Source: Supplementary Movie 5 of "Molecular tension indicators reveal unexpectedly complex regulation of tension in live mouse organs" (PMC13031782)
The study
The authors build single-fluorophore tension sensors (TS), a circularly permuted EGFP with an elastic linker inserted into αActinin or αCatenin, with mCherry fused to the C-terminus. They make knock-in mice carrying these indicators and image cultured cells, isolated cells and whole organs.

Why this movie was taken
It tests the αActinin indicator in heart muscle. A living cardiomyocyte isolated from an αActinin tension indicator mouse (expression throughout the body, by Ayu-Cre) is filmed before and after adding blebbistatin, a myosin II inhibitor. Single panel, merged colours: green is αActinin-TS, designed to dim as tension on αActinin rises; red is αActinin-mCherry, which reports the amount of sensor protein. Overlap looks yellow. The paper places the indicator at the z-discs, giving a striated pattern. Superresolution (SRRF-Stream) spinning-disk imaging, 1 frame per min, played at 8 frames per s. Scale bar 20 µm. No clock is visible in the frames supplied; the time of drug addition and its concentration are not stated for this movie.

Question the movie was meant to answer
Does the indicator's colour at the z-discs depend on myosin II activity, and if so how and where in the cell?

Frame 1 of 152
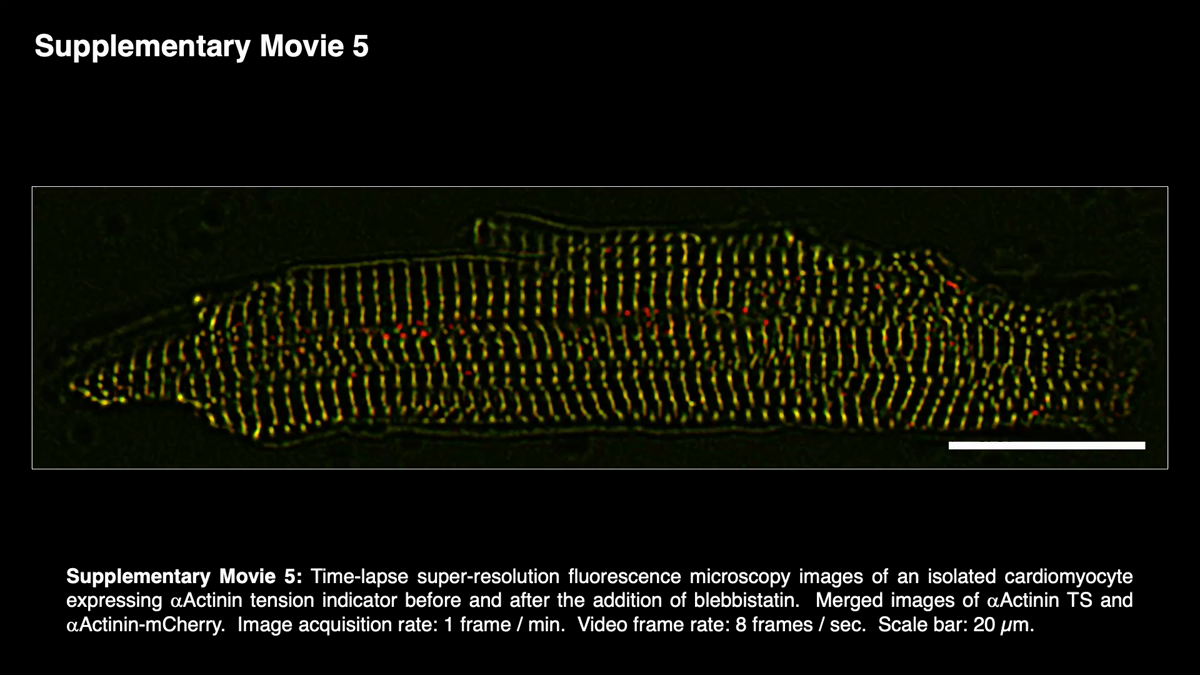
This cell is a heart muscle cell whose myofibrils run along its length, each a chain of sarcomeres joined at z-discs. In the z-disc, αActinin crosslinks actin filaments of opposite polarity from neighbouring sarcomeres, so when myosin II pulls those filaments toward the sarcomere centre, the force should pass through αActinin. Titin also anchors there, so passive tension can load the z-disc without active myosin. TS should dim under load while mCherry reports sensor amount, so if myosin supplies resting tension, blebbistatin should raise TS relative to mCherry.

The myofibrils are well ordered now, presumably before the drug: z-discs repeat about every 1.6 µm by the scale bar, somewhat short for a resting cell, which would fit an unloaded cell with some residual contractile tone. The group's protocol keeps such cells in BDM, another myosin inhibitor, to stop beating (PMC13652716), so any resting tone here is probably already reduced. Neighbouring myofibrils are mostly in register, though their z-discs bend and break up toward the ragged end. TS and mCherry overlap along most z-discs, so the sensor is built into them, but one merged frame gives no absolute tension. Scattered mCherry-only puncta, several in a row between myofibrils, are probably lysosomes, where mCherry outlasts acid-sensitive EGFP, and should not be read as high tension. Faint signal also outlines the cell edge, possibly a membrane-associated pool or autofluorescence.

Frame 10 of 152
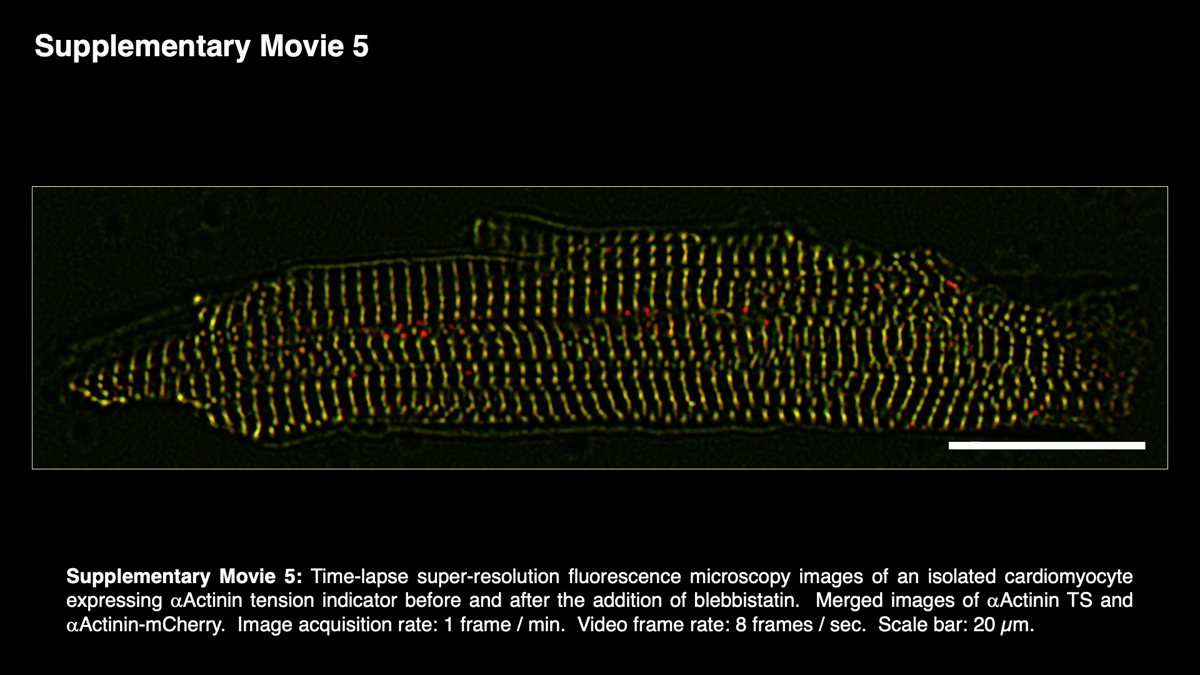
The myofibrils are in the same state as at the start, because no new moment has been recorded: these ten movie frames repeat one image. Images were taken once a minute and play back at eight per second, so each normally stays on screen for about four movie frames, and this first one is held longer. The identical z-disc spacing, register and TS-to-mCherry balance therefore say nothing yet about whether the cell is quiescent.

This is probably still the pre-drug baseline. What the image can show is that the sensor is distributed along all the z-discs, with TS and mCherry together in nearly every one, so a later change in their balance could be followed anywhere in the cell. A twitch lasting under a second would fall unseen between images a minute apart. The equal overlap does not show that αActinin is free of tension, since constant myosin tone or passive titin tension could look the same.

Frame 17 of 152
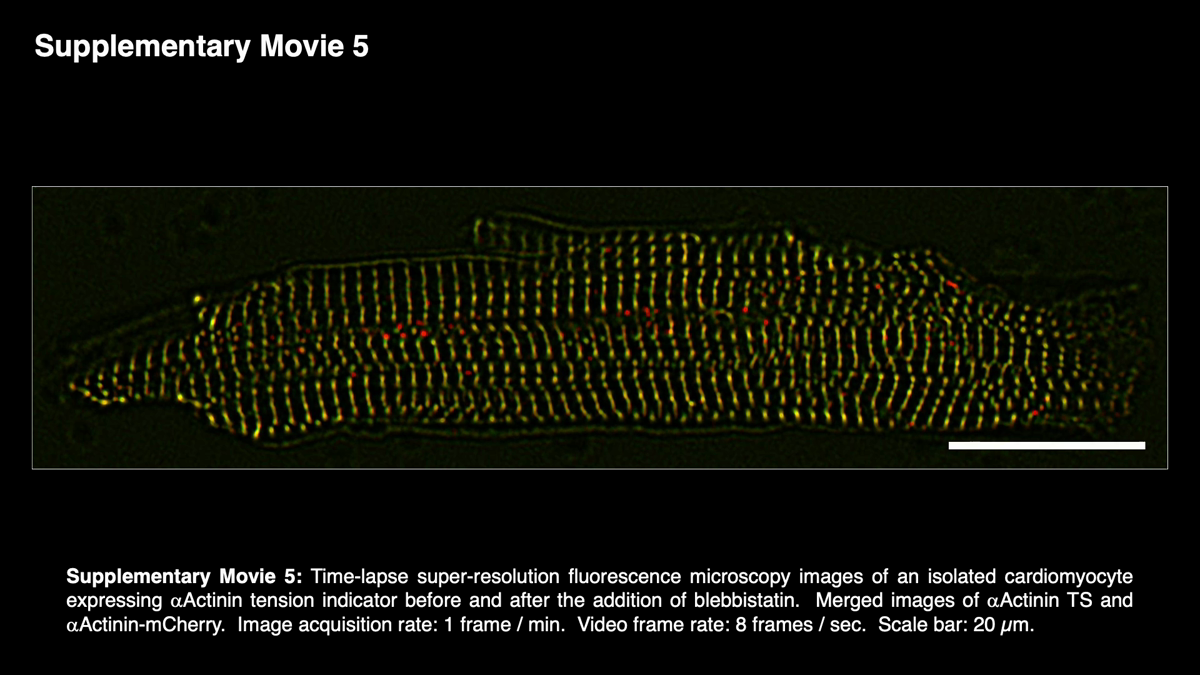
The myofibrils remain structurally steady across the first new image, one minute after the opening one. Z-discs keep their spacing, and even the bent and split ones toward the ragged end hold their shape, so the sarcomeres neither shorten nor lengthen visibly. The αActinin lattice therefore looks mechanically balanced, with any active pull from myosin matched by the elastic elements of the sarcomere and by the cell's attachments.

The z-discs look duller, with TS and mCherry both down by about 8 to 10%. TS does not gain on mCherry; the ratio slips by about 2%. The empty area outside the cell brightens slightly in both signals, so contrast has fallen everywhere, which is probably display or reconstruction variation and not a change in αActinin load. If blebbistatin unloads αActinin, TS should gain on mCherry at the z-discs themselves, beyond any change in the background. Z-disc spacing need not change, because an unloaded cell can lose myosin force with little movement. The mCherry-only puncta stay in place.

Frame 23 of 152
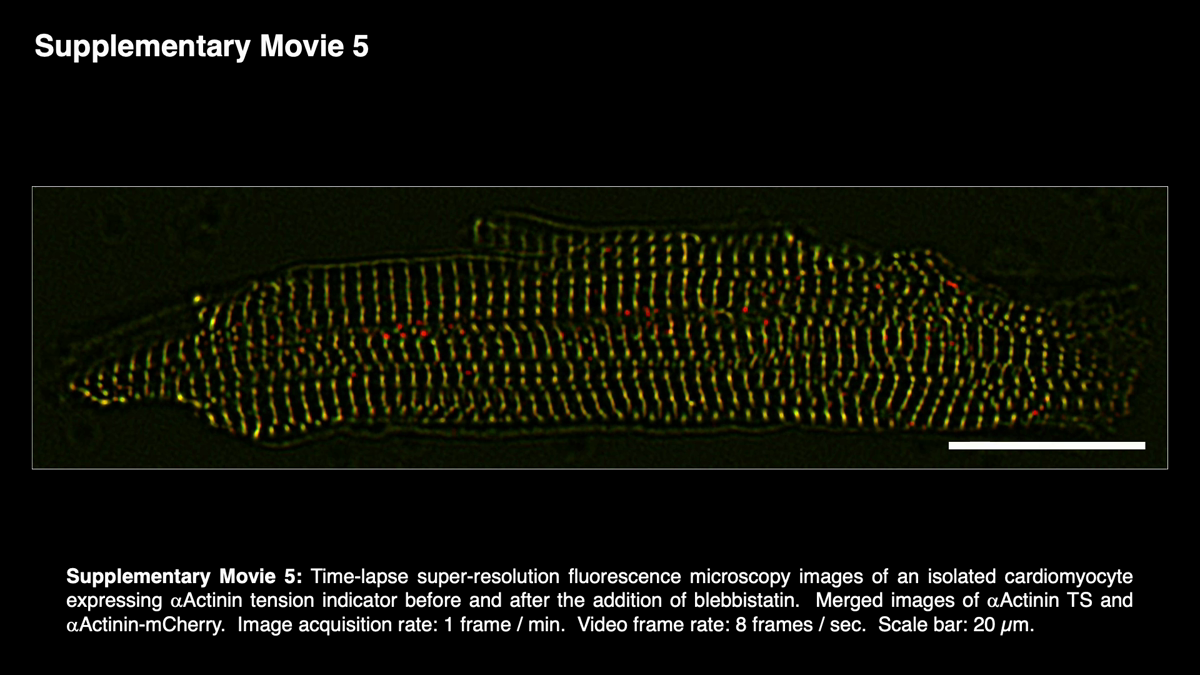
The myofibrils still hold their mechanical balance in the next image, about one minute later. Z-disc spacing, cell length, and the bends and splits toward the ragged end all stay unchanged. TS and mCherry on the z-discs each slip by about 2%, and their ratio moves by less than 1%, so αActinin shows no change in load.

With three images now recorded over about two minutes, this is a short but steady baseline, probably before the drug. It shows that the TS-to-mCherry balance varies by only a few per cent from image to image when nothing else changes, which sets the size a real response must exceed. The steady sarcomere length could not by itself reveal a loss of tone, because loss of a small resting tension might cause too little lengthening to see here. The mCherry-only puncta also keep their places between myofibrils, so nothing suggests the cell has contracted or been disrupted.

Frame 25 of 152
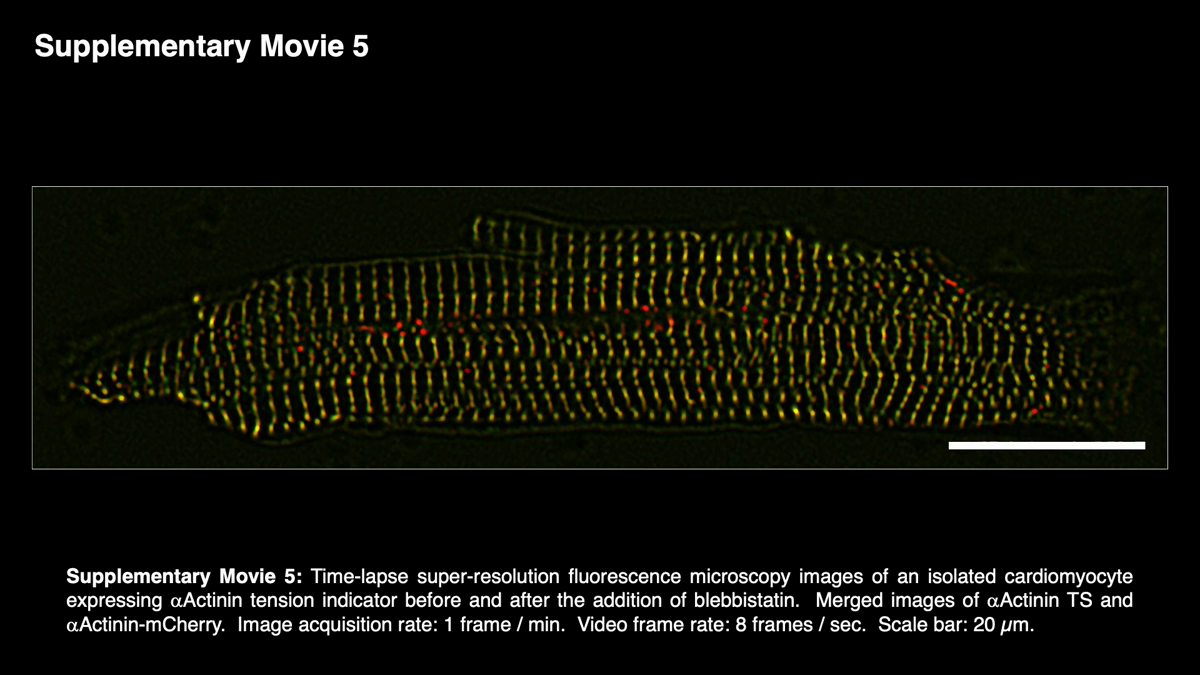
The αActinin indicator shifts away from TS along the whole cell within one minute: z-disc TS falls by about 10 to 15% while mCherry falls by only 3 to 5%, so their ratio drops by about a tenth. Taken alone, that is the direction of higher load. But the whole cell also moves by nearly 0.2 µm in the same image, the z-discs at the thin, frayed end fade in both signals, and mCherry-only puncta brighten in some places and dim in others, so the focal plane has changed too.

This is probably the moment the drug was added. In the group's protocol blebbistatin is delivered by exchanging half the medium, and such exchange can shift focus and position (PMC13652716). A focus change that affects TS more than mCherry, or a brief change in pH or temperature acting on EGFP, could then explain the drop at least as well as a pull on αActinin. Sarcomere spacing does not change, so the cell has neither contracted nor relaxed visibly.

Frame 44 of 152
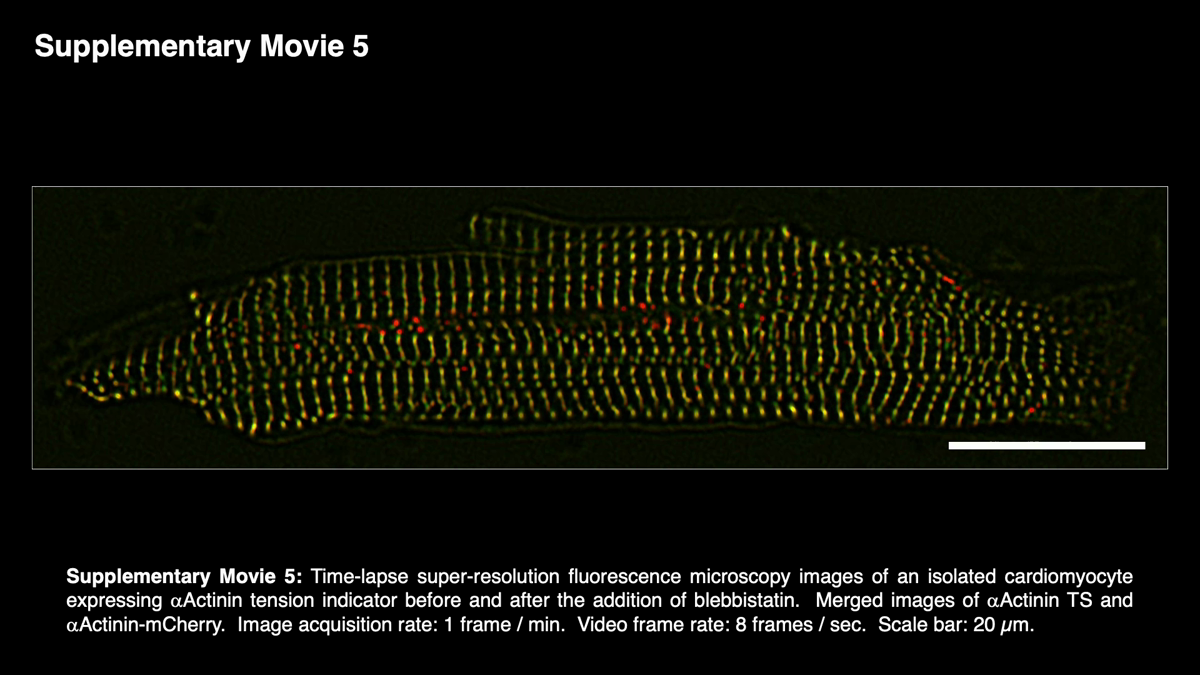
ΑActinin begins a slow shift toward TS over these five minutes. TS at the z-discs rises by about 6% and mCherry by 2 to 4%, so the ratio climbs by about 3 to 4%, with about four in five z-disc segments rising. The gain is uneven: it is largest toward the frayed end, at about 8%, and absent in the tapered end. This is the direction expected if myosin load is falling, and the cell-free area does not lean toward TS with it. The whole cell, however, drifts by about 0.4 µm, fast at first and then slowing, as a dish settling after handling would. Recovery of focus could therefore supply part of the gain.

The myofibrils keep their sarcomere length. Z-disc spacing, bends and splits are preserved and both ends move together, so the cell has shifted and not shortened. The mCherry-only puncta keep their brightness and their positions between z-discs, which argues against mCherry bleaching as the cause. If myosin tone is falling, it is doing so without visible sarcomere lengthening.

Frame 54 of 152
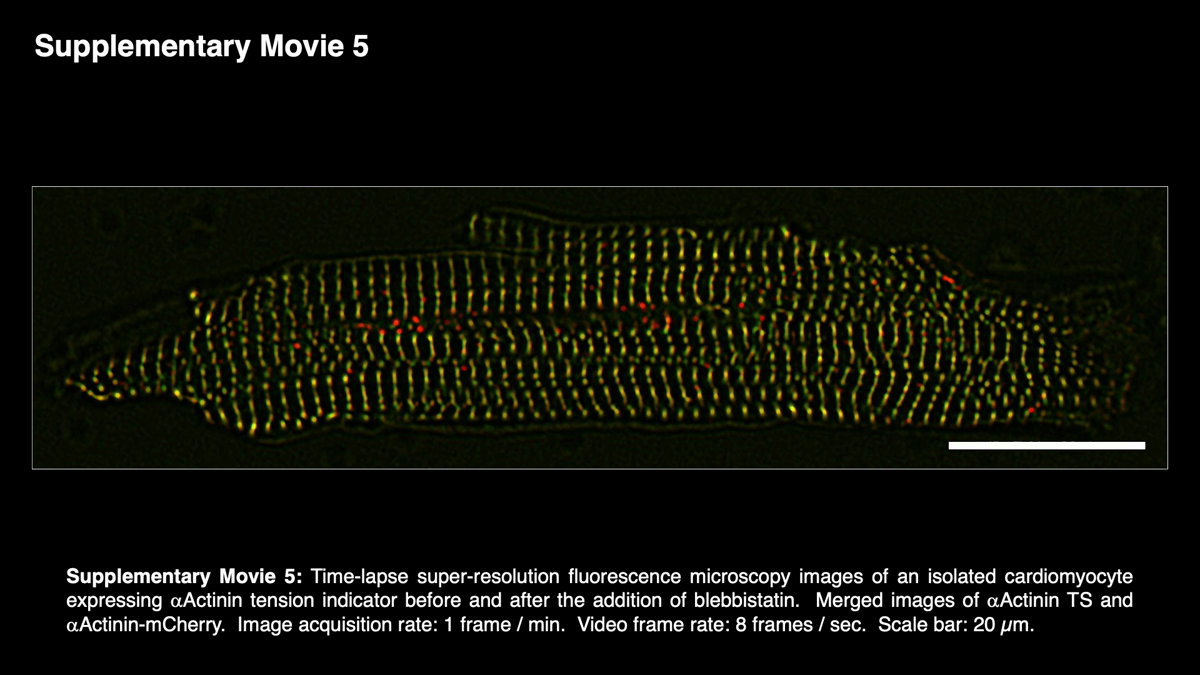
ΑActinin keeps drifting toward TS over these two minutes. The TS-to-mCherry ratio at the z-discs rises by a further 2% with mCherry steady, most toward the frayed end and least in the tapered end, as before. The shift is small, but it has now run in one direction through several successive images, which random variation would be unlikely to produce. Slow unloading of αActinin as blebbistatin enters, or a continued recovery from the focus change at frame 25, would both fit.

The myofibrils hold their length: z-discs keep their spacing, and the bent and split ones near the ragged end keep their shape. At the frayed tip, the outermost z-discs become slightly easier to see, with both signals present. Such a partial return favours a change of focus or tilt over lasting loss of αActinin as the cause of the fading noted at frame 25, though it does not prove it. The mCherry-only puncta remain lodged between the myofibrils.

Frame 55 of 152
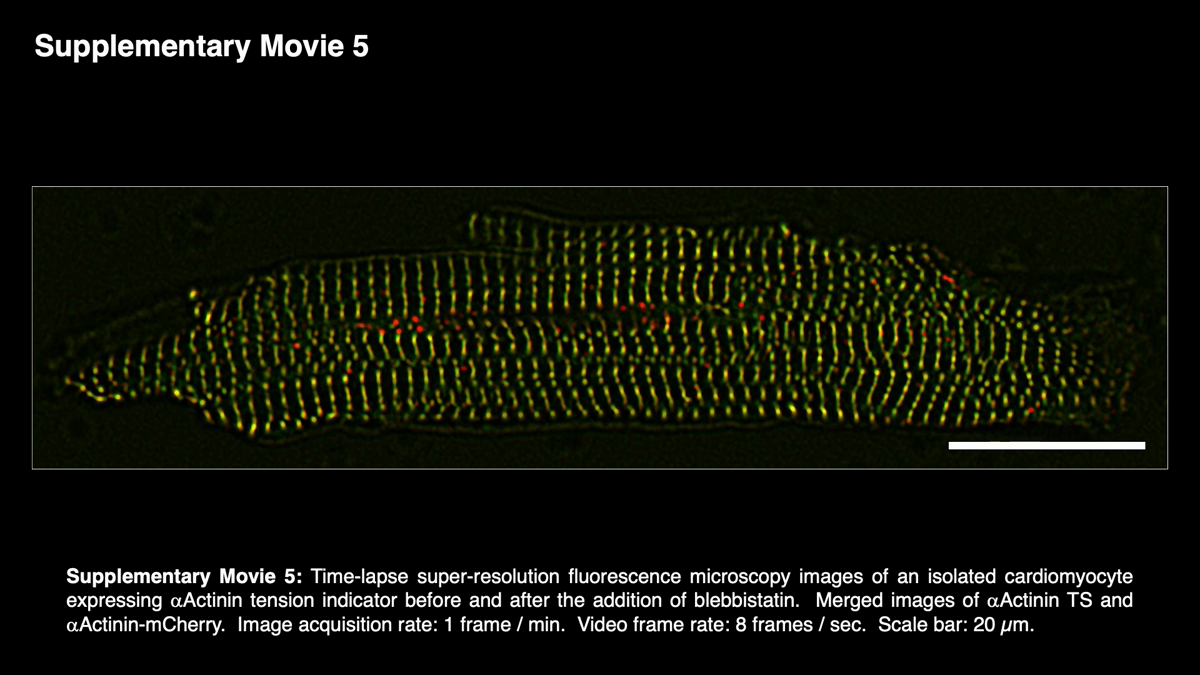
ΑActinin's indicator jumps toward TS along the whole cell within one minute. TS at the z-discs brightens by about 12% while mCherry rises by under 3%, so their ratio climbs by about a tenth, and nearly 95% of z-disc segments rise, from the tapered tip to the frayed end. This is the strongest sign so far that αActinin is losing load. It comes about eight minutes after the probable drug addition, and spread along every myofibril as loss of myosin pull throughout the cell would be.

Focus explains it poorly: the z-discs are no thinner, the cell barely moves, and mCherry hardly changes. The cell outline and the cell-free area do not gain TS, which argues against brighter illumination or display of the whole TS signal. A jump this sudden and synchronous could still include an acquisition change specific to TS. Weak TS-weighted specks between the z-discs also strengthen; these could be unloaded αActinin outside the lattice or blebbistatin, which is itself fluorescent (PMC4886532). Sarcomere length does not change, so any loss of myosin pull happens at fixed length.

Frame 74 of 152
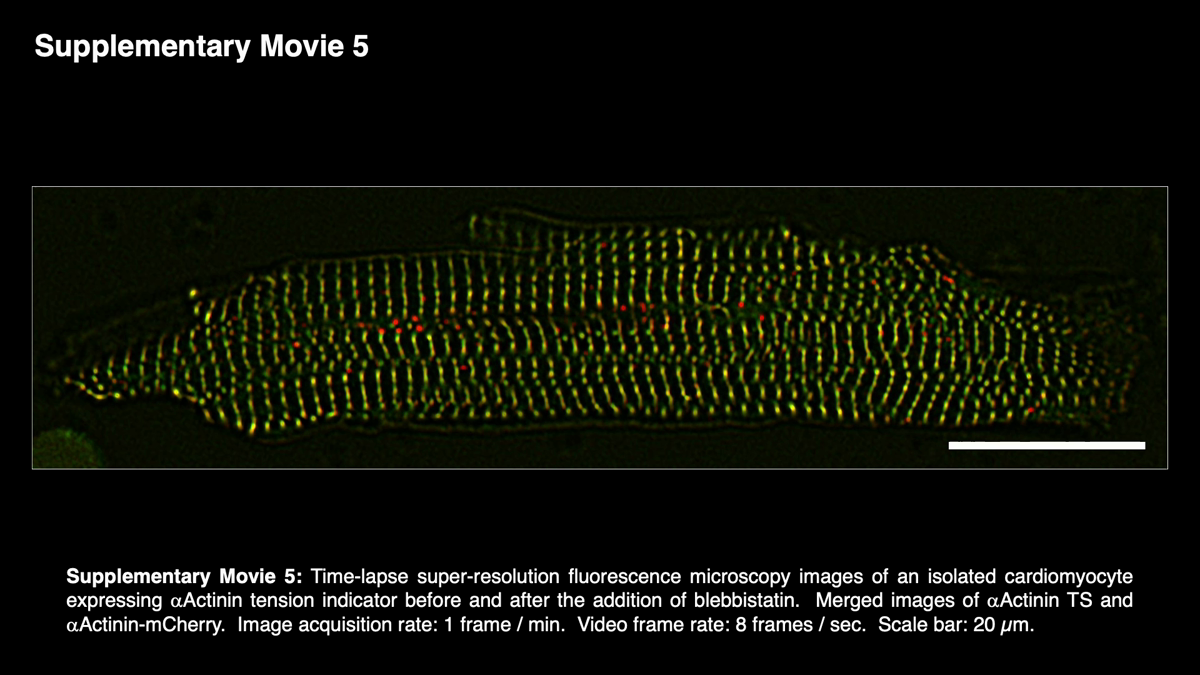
ΑActinin takes a second step toward TS and then settles. In the minute after frame 55 the TS-to-mCherry ratio at the z-discs rises by another 4 to 5%, again with little change in mCherry, and over the next four minutes it stays almost level. The ratio is now about 8% above its level at frame 23 and about a fifth above its low at frame 25. This fits myosin load falling to a new, lower level. The gain is greatest toward the frayed end and smallest in the tapered end. The mCherry-only puncta do not fade overall, so mCherry bleaching is not the cause.

Sarcomere length is unchanged, so the lost pull is not letting the cell visibly lengthen. In the short side strip, the z-discs at its free end lose both signals, which fits a tilt out of focus better than unloading.

A fragment seen in the TS signal only appears near the tapered end in a single image, around frame 59, probably drifting debris or an aggregate of the fluorescent drug. From frame 71 a rounded body without striations drifts in beside that end. It is probably a detached or dying cell, and the cardiomyocyte shows no mechanical response to it.

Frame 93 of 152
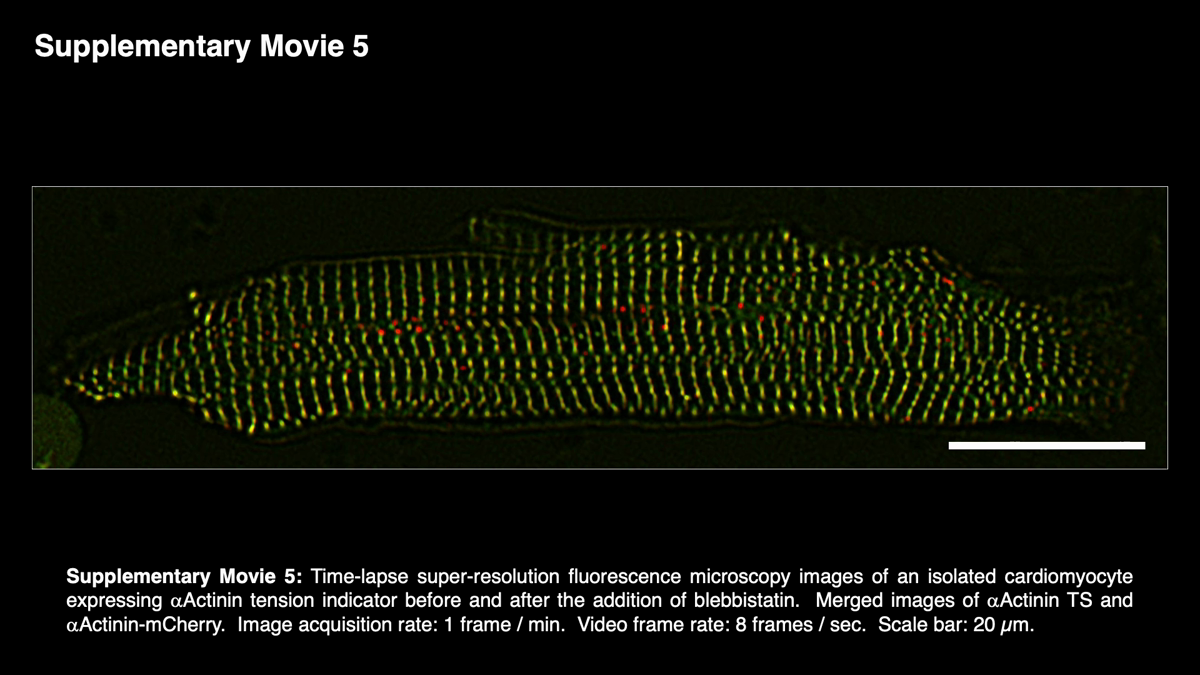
ΑActinin keeps the TS-weighted balance reached at frame 74 and edges slightly further over these five minutes. The ratio at the z-discs rises by about 3%, but TS and mCherry both dim and mCherry dims a little more, so this small extra gain could come from mCherry loss or focus and not from further unloading. The tapered end, which had lagged, now gains most, while the frayed end slips back a little. The difference between the two ends is therefore shrinking.

The myofibrils do this without changing sarcomere length: z-disc spacing, the bends near the frayed end and the position of the tapered tip are all preserved to within a fraction of a micrometre. Passive titin tension and the lattice itself probably hold the z-discs in place. Several mCherry-only puncta in the half of the cell toward the tapered end dim while their neighbours stay bright, which points to a local change of focus more than uniform bleaching.

The rounded, unstriated body comes to lie beside the tapered tip, and the z-discs there neither shorten nor deform, so it exerts no visible pull on the cell.

